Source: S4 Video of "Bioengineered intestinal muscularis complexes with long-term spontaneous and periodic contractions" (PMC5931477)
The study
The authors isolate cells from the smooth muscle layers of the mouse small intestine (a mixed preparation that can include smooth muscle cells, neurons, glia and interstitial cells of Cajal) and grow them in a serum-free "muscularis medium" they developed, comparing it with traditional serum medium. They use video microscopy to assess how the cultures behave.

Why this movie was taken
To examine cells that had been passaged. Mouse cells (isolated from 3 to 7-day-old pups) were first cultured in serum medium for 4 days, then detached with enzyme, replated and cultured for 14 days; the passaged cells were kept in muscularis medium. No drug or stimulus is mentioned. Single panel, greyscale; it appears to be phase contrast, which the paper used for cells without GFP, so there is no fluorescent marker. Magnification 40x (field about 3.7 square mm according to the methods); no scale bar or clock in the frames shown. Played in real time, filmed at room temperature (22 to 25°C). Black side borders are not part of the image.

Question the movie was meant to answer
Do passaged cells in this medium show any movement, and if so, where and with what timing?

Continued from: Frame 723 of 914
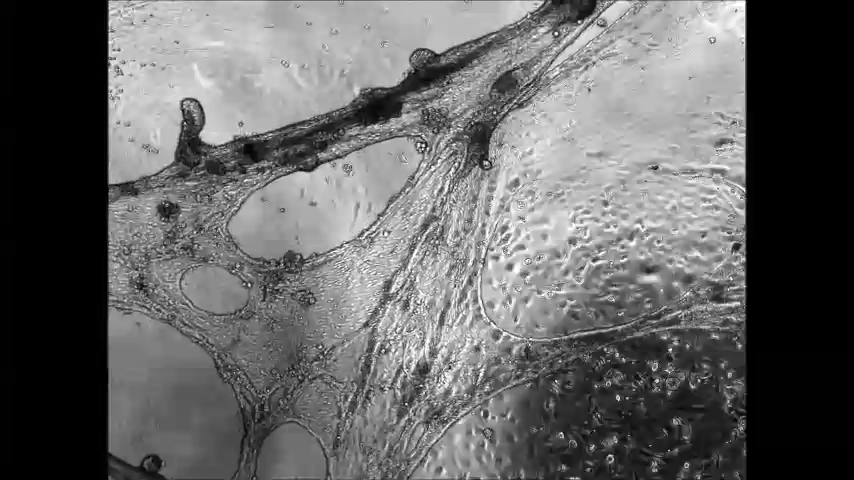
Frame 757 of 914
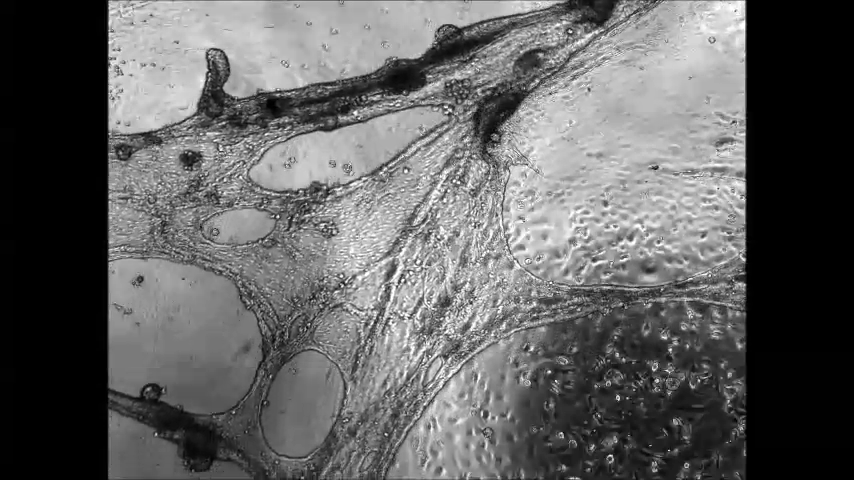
The lower pull lets go, and the network is hauled to the upper right again. After little movement until about frame 734, the round opening, right strand and left part of the cable rise through frame 746 while the elongated opening largely keeps its shape. That phase looks mostly like relaxation below plus recoil. The cable then jumps rightward and upward, at about half the speed of earlier upper-right pulls, and is still moving at frame 757. The junction's cells bunch into a dark wedge, the side strand closes against the cable and the elongated and small oval openings flatten. The sheet shortens by roughly a tenth toward the junction, so muscle within it is probably contributing this time, which recoil alone would not explain. The right strand has also become more compact, from its own shortening or tow. A dark knot is dragged into view from below, while flat ground cells stay still.

This upper-right pull starts about 85 frames after the last, but roughly 20 frames after the lower tissue reached its lowest point, later than before. The looser timing fits partial coupling, through gap junctions or stretch, or two regions with similar but separate rhythms.

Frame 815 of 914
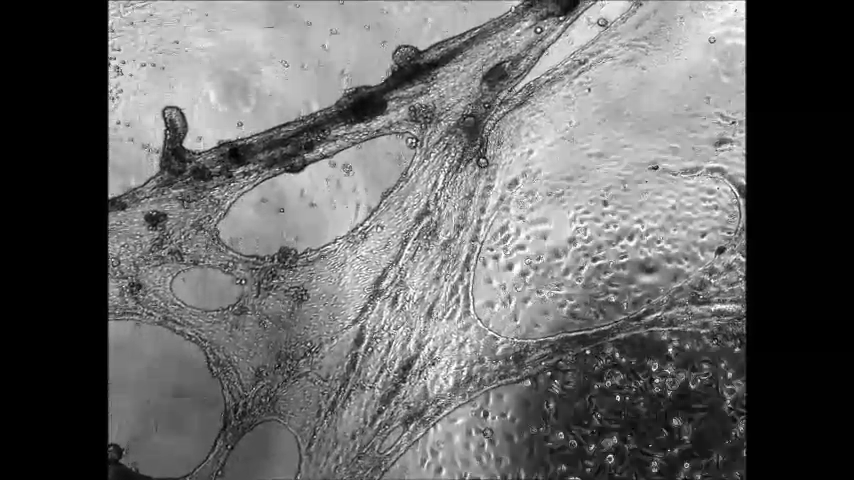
The network completes the upper-right contraction, then a strong pull toward the lower left stretches it back out. The cable's rightward and upward rise slows by about frame 767 and nearly stops by 776, while the junction's cells tighten into a dark cord reaching down the sheet's right rim. The right rim and strand then swing right and down through 786, so muscle on the right may again be shortening.

From about frame 786 the cable, round opening and lower knots move left and down together, fastest to 796 and slowing by 815. The junction spreads and the side strand parts from the cable, as expected if its muscle relaxes under stretch. Even tissue near the right margin is towed inward, and the sheet's cells align into strands, favouring active pull over recoil alone. Flat ground cells stay still.

The leftward and downward motions peak at the same moment here and nearly did near frame 707, whereas the downward one came about 35 frames later around frames 515 to 549. Left and lower muscle therefore probably fire nearly together now, or one lower-left source drives both. The interval since the last lower pull is about 85 frames, so it remains only roughly regular.

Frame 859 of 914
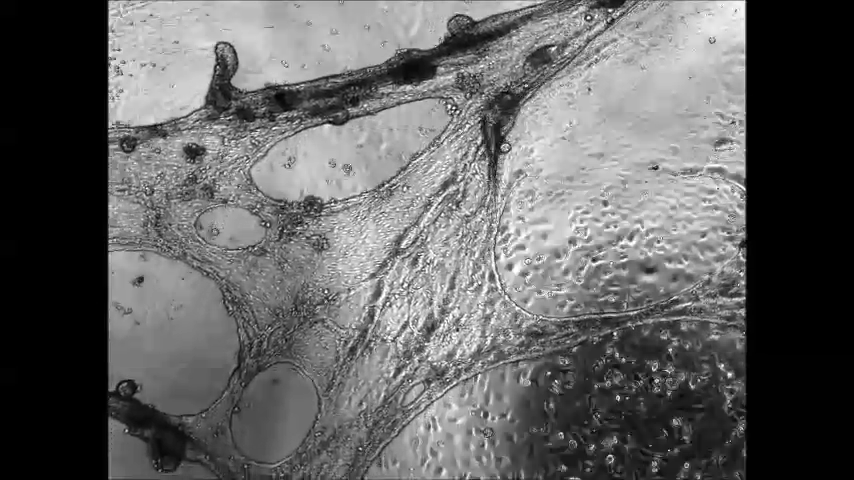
The lower-left pull lets go, then the network is hauled to the upper right again. Little moves until about frame 822. The outgrowth, left-hand tissue and round opening then rise together through 844 while the elongated and small oval openings mostly keep their shapes, so this phase looks like relaxation with recoil. The cable then moves rightward faster while still rising, and the junction's cells are drawn into a dark, narrow cord. The side strand closes against the cable, and the sheet keeps its length, so the same source beyond the upper-right margin is probably pulling and is still under way at 859. The right strand and lower dark knot are towed upward; flat ground cells stay still.

This pull starts about 20 to 30 frames after the lower tissue's lowest point near 817, whereas the first five began almost at that point. That variability suggests loose coupling of separate pacemakers, or a stretch response, more than simple fast conduction. I also understated the upper-right rhythm: its last four intervals are all about 85 to 105 frames, like the first, and only the gap before frame 462 breaks it, as if beats were skipped.

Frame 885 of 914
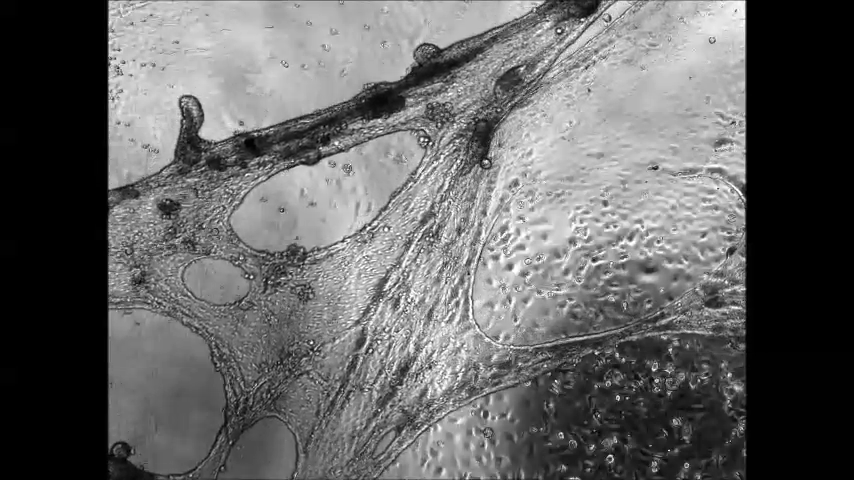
The upper-right contraction crests, then the lower-left muscle pulls the network back out. The cable barely moves from about frame 859 to 868, while the lower knots and round opening already edge left. From 872 nearly the whole network swings left and down, fastest to 876 and still moving, more slowly, at 885. The junction's dark cord loosens, the side strand parts from the cable, the elongated opening deepens and the sheet's cells draw into strands. Upper-right muscle is therefore probably relaxing under stretch, with active shortening lower left. The right rim is towed inward; flat ground cells stay still.

Leftward and downward motions again peak together, roughly 85 frames after the last such beat, so the combined lower-left pull repeats. The order of lower and upper-right pulls is weak evidence for coupling, since independent pacemakers with similar periods could alternate. The leftward return is tighter: all seven have begun about 30 frames after the upper-right onset and brought the cable back near its frame 1 position. So constant a delay may simply be how long the upper-right muscle stays shortened before it recoils, instead of excitation travelling to muscle on the left.

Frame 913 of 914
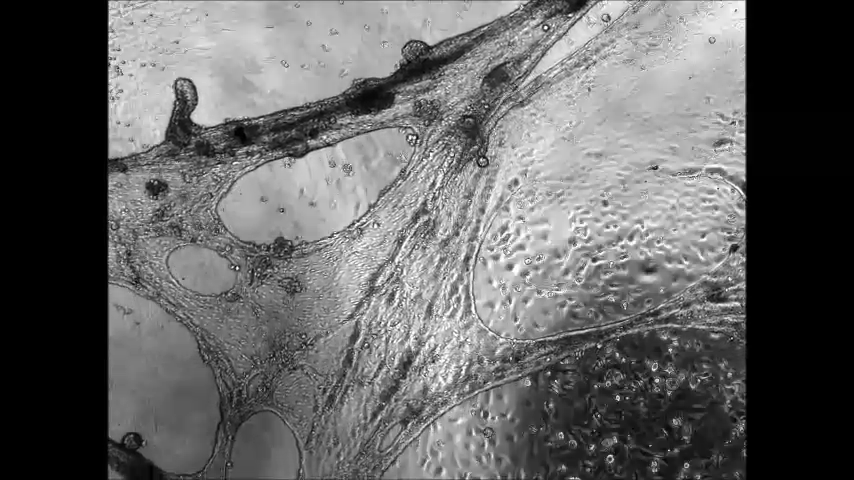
The lower-left pull lets go and the network rises, drifting only slightly left. The left-hand tissue and outgrowth still sink until about frame 894, then rise to 913, fastest at the end. The round opening rises almost as far, but the cable nearer the junction less than half as far. The elongated and small oval openings largely keep their shapes and the junction stays loose, so upper-right muscle is probably not lifting the network. Recoil probably is, though a rise that quickens leaves room for active muscle beyond the upper left. The right rim rises a little, and dark tissue is towed up from below. Flat ground cells stay still.

The leftward drift is much smaller than the rise, so it cannot show whether the lower-left pull came from one source or from two that fire together.

The movie ends before another upper-right beat. Overall, passaged muscle in this medium contracts repeatedly without a stimulus, at several sites with related but irregular timing; the pacemaker and the coupling remain unidentified.

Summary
The passaged cells formed a network of sheets and cables, probably mainly smooth muscle, that contracted without a stimulus and slid over its substrate. In such tissue, depolarisation normally opens L-type calcium channels, myosin shortens the cells, and calcium removal plus elastic recoil restores their length. Two kinds of event alternate. In one, the sheet itself shortens: its left part by about a third near frames 73 and 625, its central part and junction by about a quarter near 207 and 331. In the other, the network is towed with little shortening in view. Pulls to the upper right began near frames 17, 120, 462, 567, 662, 747 and 840, drawing the junction into a narrow cord, and each was followed by a leftward return. Pulls from below bottomed out near frames 19, 121, 289, 383, 461, 565, 727, 817 and 897, stretching the sheet's cells into strands, as at frame 723. The network was partly relaxing at frame 913. The pacemaker cells and the coupling remain unidentified.

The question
The movie clearly shows that passaged cells move, and answers where and when only partly. The joined network contracts repeatedly while the flat ground cells stay still. Muscle shortens within the left and central sheet; other sources probably lie beyond the upper-right, lower and perhaps left margins, out of view (frames 39, 59, 191, 331, 483, 723). Regions do not share one fixed rhythm, but the upper-right and lower pulls usually recur every 80 to 110 frames, with longer gaps. The frame rate is not stated; the study's other real-time movies work out at about 15 to 30 frames a second, which would make this roughly 3 to 7 s. That is slower than the 1.2 to 1.5 s slow-wave interval of intact mouse small intestine [PMC4740389], as room temperature might cause. The study's serum-medium movie is nearly motionless, but those cells are not described as passaged, so it is not a matched control.

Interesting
1. Every leftward return began about 30 frames after an upper-right onset. The delay may be how long the upper-right muscle stays shortened before recoil, or excitation or stretch crossing the sheet. Confidence is high for the timing and low for the mechanism. Calcium imaging beside a cut or gap-junction block would test conduction. Blocking myosin to remove stretch may mislead, because in chick gut organoids it also stopped the calcium rhythm, in pacemaker cells too [PMC12373395].

2. Upper-right pulls came 85 to 105 frames apart except for one gap of about 340, during which the central sheet contracted twice. Beats may have failed to reach that muscle, as waves drop out between weakly coupled pacemakers in models of mouse intestine [PMC4740389], or its pacemaker may have paused. Confidence is low because there was one gap. Longer calcium recordings, Kit staining, and Ano1 block or tetrodotoxin would test interstitial cells of Cajal and neurons.

3. Flat ground cells stayed still beside contracting tissue. They may be non-muscle, dedifferentiated muscle, uncoupled, or too firmly attached to shorten visibly. The stillness is clear; its cause is not. Smooth muscle myosin staining, calcium imaging and traction-force microscopy would separate these.

